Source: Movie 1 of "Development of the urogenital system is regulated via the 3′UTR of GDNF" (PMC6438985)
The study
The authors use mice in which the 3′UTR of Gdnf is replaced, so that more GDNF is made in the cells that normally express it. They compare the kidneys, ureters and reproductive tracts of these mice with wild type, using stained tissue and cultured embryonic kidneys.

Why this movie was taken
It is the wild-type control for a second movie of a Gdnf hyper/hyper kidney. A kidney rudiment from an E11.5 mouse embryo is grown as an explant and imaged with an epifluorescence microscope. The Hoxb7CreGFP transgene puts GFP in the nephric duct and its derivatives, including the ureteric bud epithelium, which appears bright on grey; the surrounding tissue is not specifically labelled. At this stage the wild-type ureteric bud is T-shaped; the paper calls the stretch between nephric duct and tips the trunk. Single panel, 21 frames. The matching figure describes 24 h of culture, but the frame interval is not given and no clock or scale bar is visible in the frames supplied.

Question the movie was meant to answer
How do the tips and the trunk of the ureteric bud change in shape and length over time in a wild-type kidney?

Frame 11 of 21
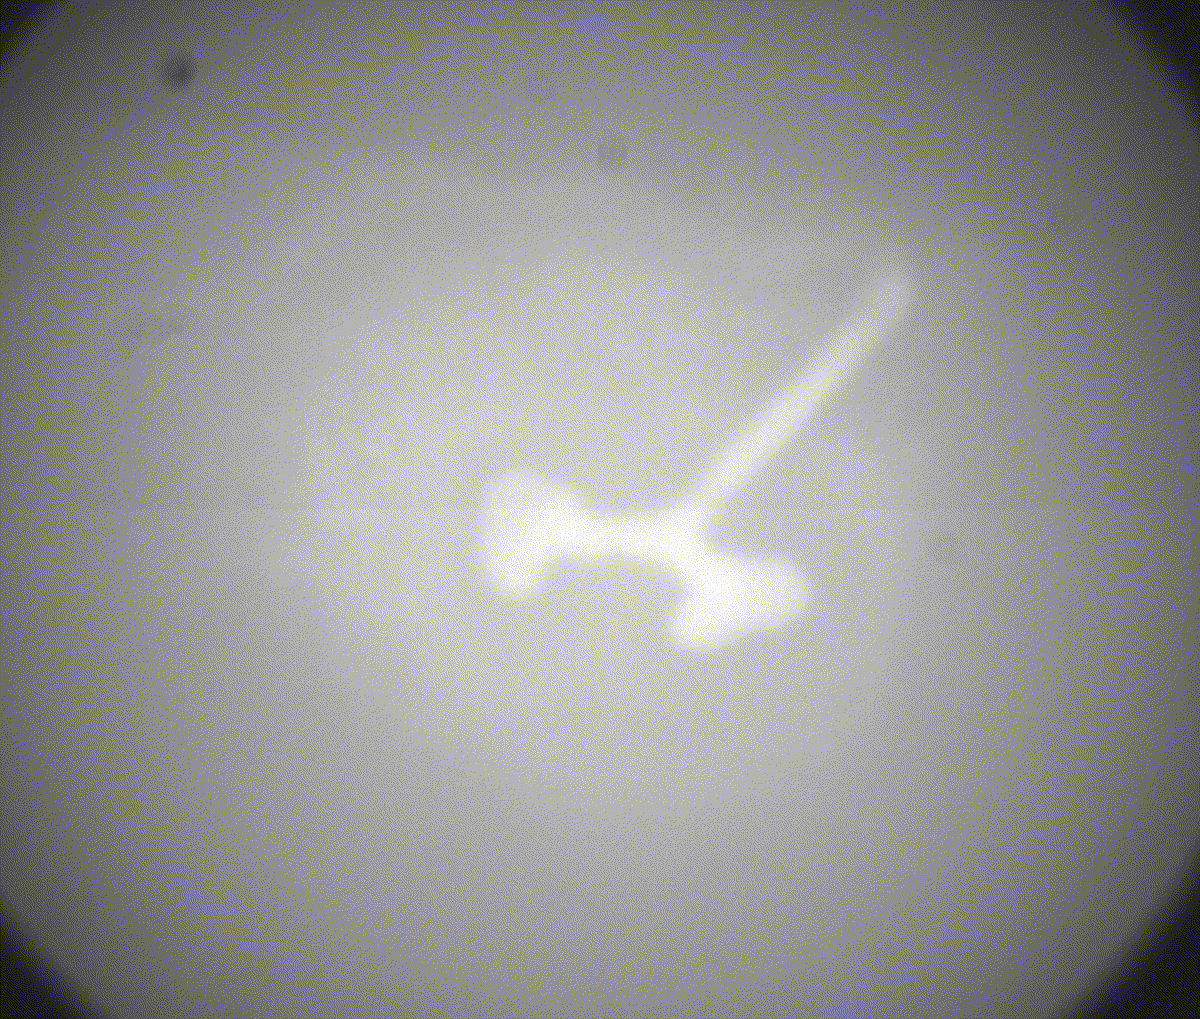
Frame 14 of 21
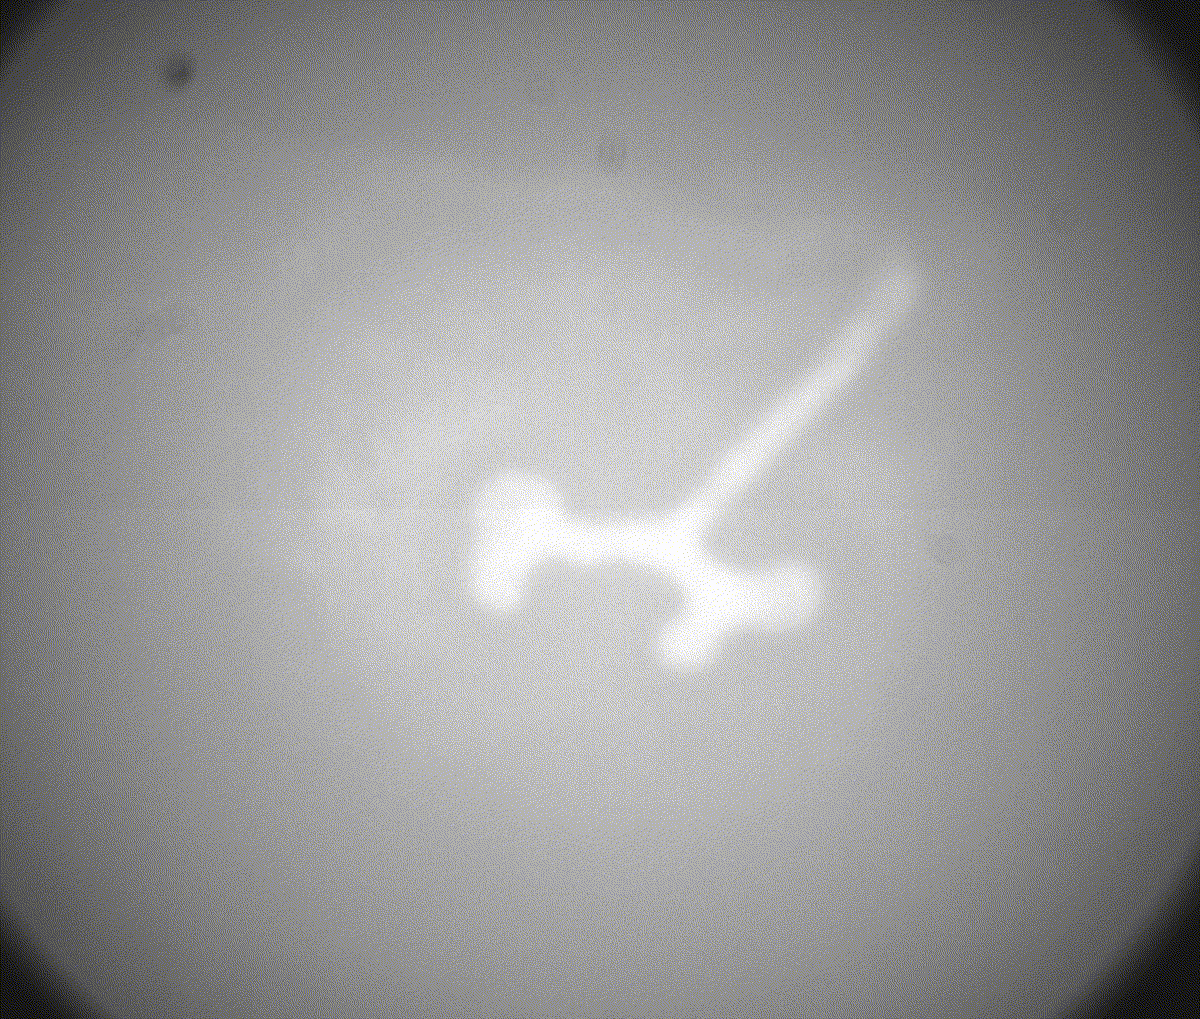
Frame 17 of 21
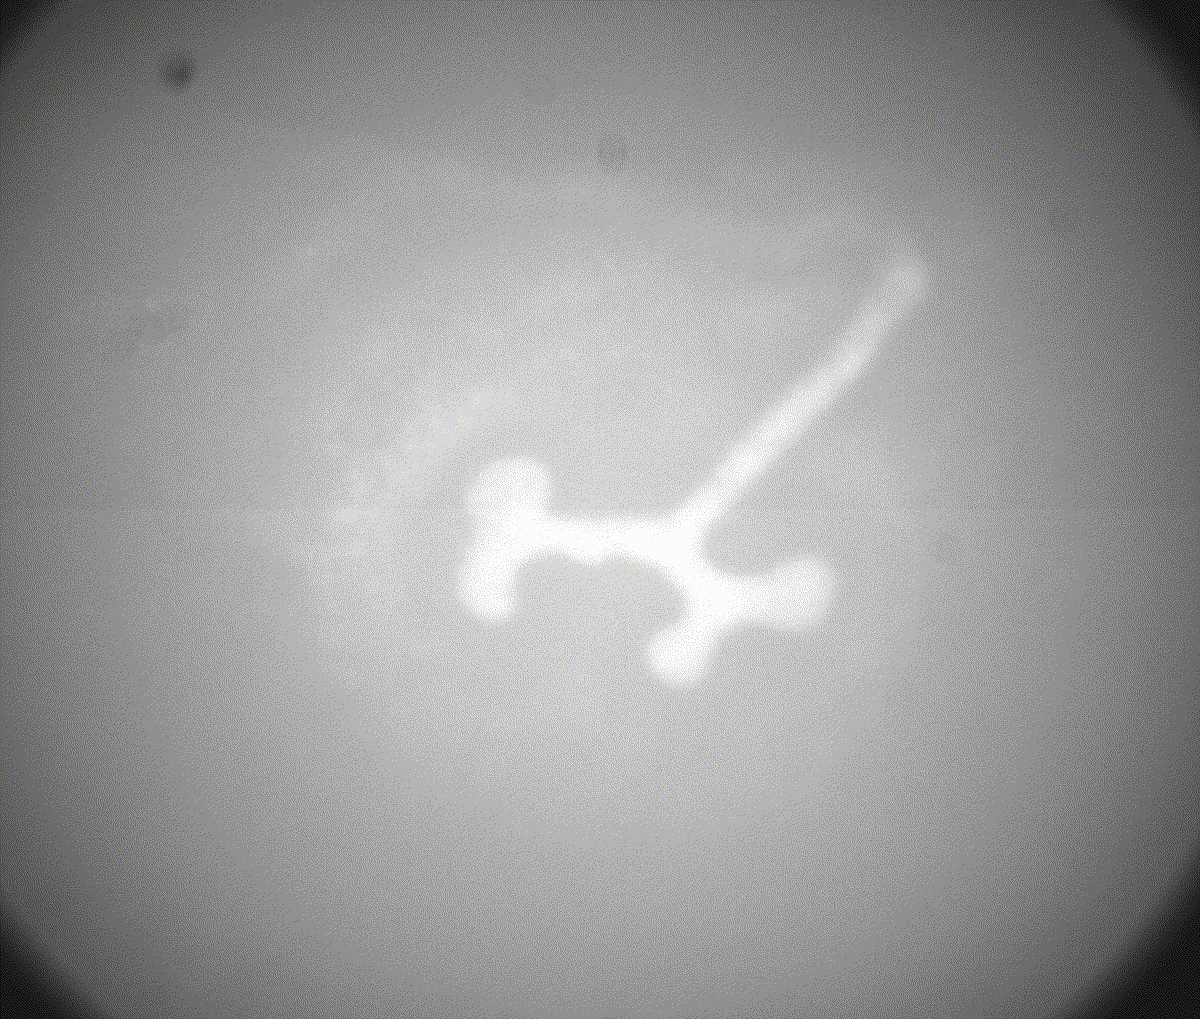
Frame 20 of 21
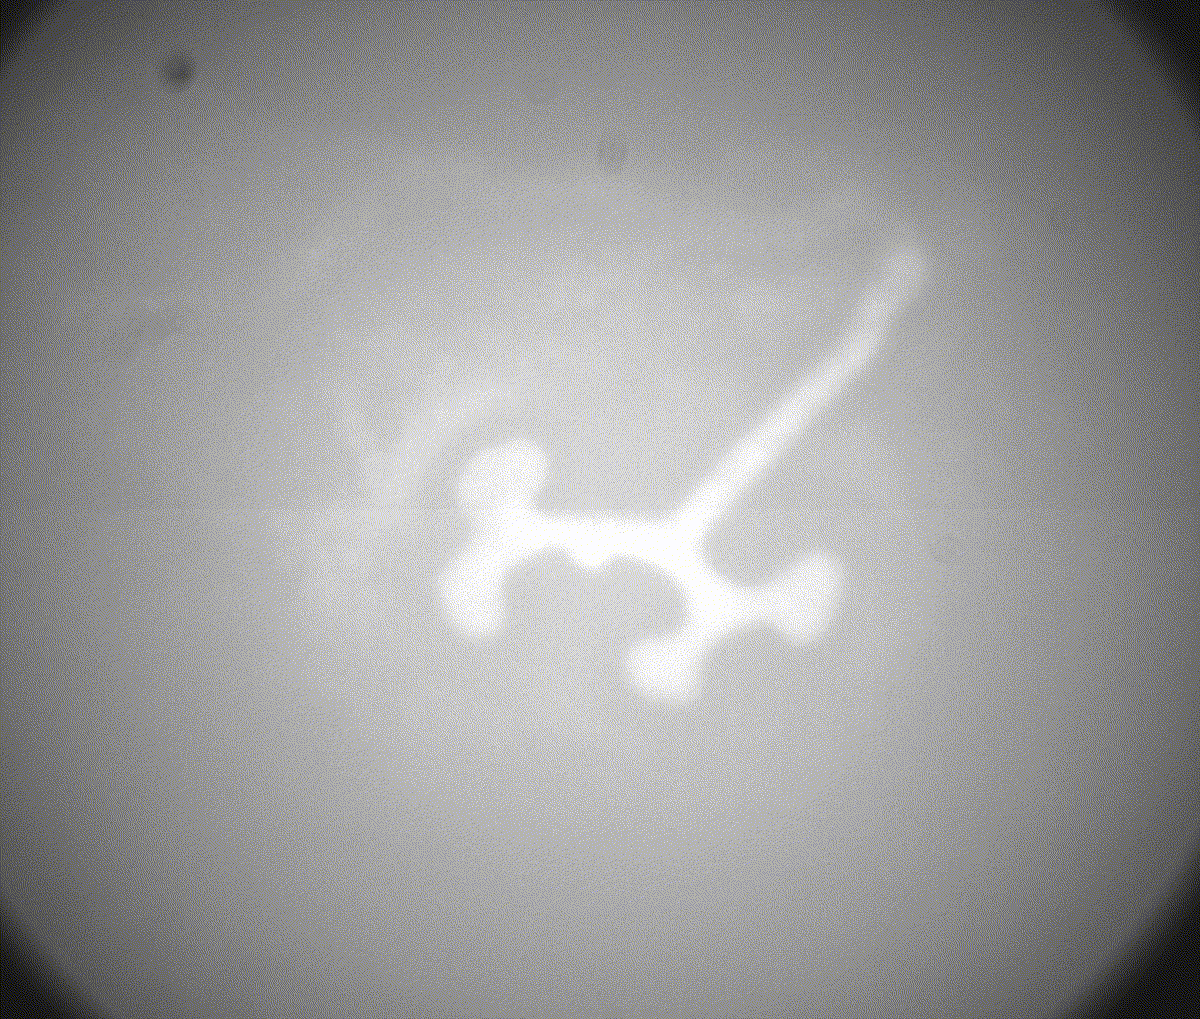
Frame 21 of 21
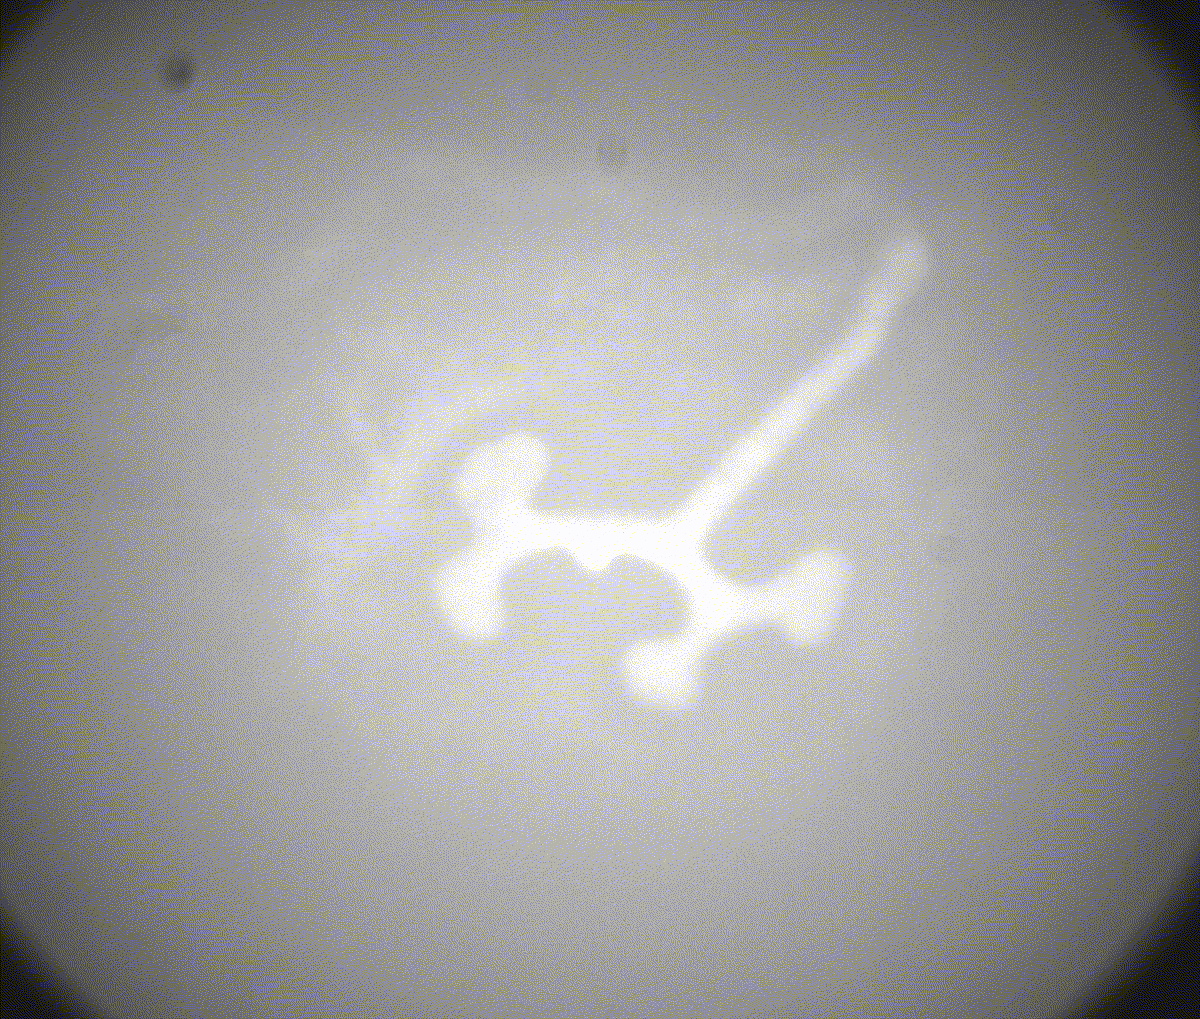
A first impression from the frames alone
A small outgrowth forms from stalk epithelium behind an already bifurcated tip. Seen: a low bump appears around frames 13-14 on a stalk whose inner edge was smooth at frame 12. It persists through sharp and soft frames, stays in nearly the same place and is a pointed protrusion by frames 20-21. The opposite edge of the stalk shows no matching dent, which argues against simple buckling. Established: ureteric branching is mostly terminal, and lateral buds from stalk are uncommon in cultured kidneys. Inference: the bump lies roughly where the base of the ampulla was before the stalk narrowed (frames 5-11), so a few cells may have kept or regained tip identity after being left behind. That would be notable in a wild-type kidney, because ectopic budding is what excess GDNF would be expected to cause. A branch growing toward the viewer and seen partly end-on remains possible.

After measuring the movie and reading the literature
A side bump grows on a kidney-duct stalk
In the one normal mouse kidney filmed, a small bump grows steadily from the side of a young duct stalk behind the forked tip; it may be the start of a side branch, an uncommon event already described in such cultures.

The missing tests come first: nothing here shows a lumen, tip markers or what the bump becomes, so whether it is a branch is untested. What is seen is one bump, on one of two arms, in the only wild-type explant filmed.

The ureteric bud normally branches at swollen tips, the ampullae, leaving narrow stalks behind. Here a bump grows on the longer arm's stalk, facing the bay between the arms. Measured between its flanking valleys it is absent at frames 8-9, 3 px high at frame 10, about 6 px over frames 13-16 and 18.7 px at frame 21. A second tracer agrees, and the same measure on the stalk's opposite edge and the trunk stays at or below 2.6 px, apart from one trunk edge in frames 9-13 where tracing probably failed. Blurring the sharp frame 21 to match frame 19 leaves 18.5 px, against 11.6 px at frame 19.

The first reader's timing needs correction: the bump emerges around frames 10-11, as the ampulla base narrows, rather than from a smooth stalk at frame 13. Its place supports part of the inference. It stays near x = 590, where the ampulla's shoulder stood at frames 9-10, while the shoulder retreats to x = 529.

My best explanation is an incipient lateral, or delayed third, branch (about 60%, inferred). The main rival is a passive fold left by uneven narrowing (about 25%). The nearly flat phase fits that rival; the near-tripling over frames 16-21 argues against it. The opposite edge is shown flat by the baseline fit only at frames 20-21. A branch along the viewing axis remains possible.

In the one Gdnf hyper/hyper movie, a shoulder near the ampulla base grows into a full bud. It shows what an unequivocal bud looks like but is not a repeat.

The source paper prints the bump in Fig 4A at 20 h, rotated 180 degrees, without comment. Two wild-type cultures in Fig 5 and two younger wild-type buds in Fig S5 show no obvious stalk bump.

The event is of a known kind. In eight wild-type E11.5 cultures, 14% of branches at 24 h were scored lateral. Another paper describes tips forming anew from trunks during rare lateral branching in culture. The bump therefore does not imply excess GDNF. What remains is a record of one onset, at the ampulla base during forking. Longer culture, optical sections and Ret or Wnt11 staining would settle it.

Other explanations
1) Passive fold or relic of the ampulla wall left by uneven narrowing (about 25%). For: emerges as the shoulder passes; nearly flat over frames 13-16. Against: prominence rises from 6.7 to 18.7 px over frames 16-21 with no dent on the opposite edge at frames 20-21 and no comparable bulge on the other usable edges. Not excluded without optical sections.
2) A branch along the viewing axis tilting into view (about 10%). For: widefield cannot show depth; brightness has a peak of about 1 grey level at x = 589 in frames 15-18, close to saturation. Against: no isolated peak there in less saturated frames 11-14. Weak either way.
3) Debris, a nephrogenic structure or a cell touching the stalk (about 3%). Against: contours continuous with the stalk, gradual rise in one place.
4) Focus, saturation or display artefact (about 2%). Against: blur matching, four edge measures and quiet control edges, and the printed panel.

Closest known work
Nearest, opened: PMC3219680 (Cer1). Time-lapse of eight cultured E11.5 kidneys per genotype; wild type at 24 h 57% bifid, 29% trifid, 14% lateral branches; 12% lateral at 48 h. Same: wild-type E11.5 explant, lateral branches within 24 h. Differs: tabulated branches, no frame-by-frame account in the passages read.
PMC4760680 (Ret/Etv4, opened): de novo formation of tips from trunks has been observed in cultured kidneys during rare lateral branching events (citing Watanabe & Costantini 2004) and can be induced by juxtaposed mesenchyme. Same: the proposed process. Differs: no equivalent bump in the passages read.
PMC4299504 (node retraction, opened): notes that trifurcations and lateral branches are seen in time-lapse; its own subject is different.
Watanabe & Costantini 2004, the primary source, was not opened.
Left as new: only the onset record of one bump, its fixed place at the former ampulla base, near-flat phase and later growth. I have not shown that this is absent from the primary source.

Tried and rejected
Late growth as a focus effect: rejected by blur matching. Saturation glare: rejected because the change is local and control edges stay flat. Smooth edge at frame 12: rejected, prominence is 4-5 px against a usable background of at most 2.6. My earlier statement that the bump was barely above other irregularities before frame 17 rested on the contour scan, which also marks fork curvature; the like-for-like control replaces it. Fitted-baseline height has a floor of 4-5 px before frame 10 and is not used for onset. Gradient-edge heights before frame 12 were unstable (residual sd up to 5.7 px). Trunk side A in frames 9-13 (16-28 px) discarded as probable tracing failure, not inspected. A wild-type behaviour that contradicts the field: rejected.

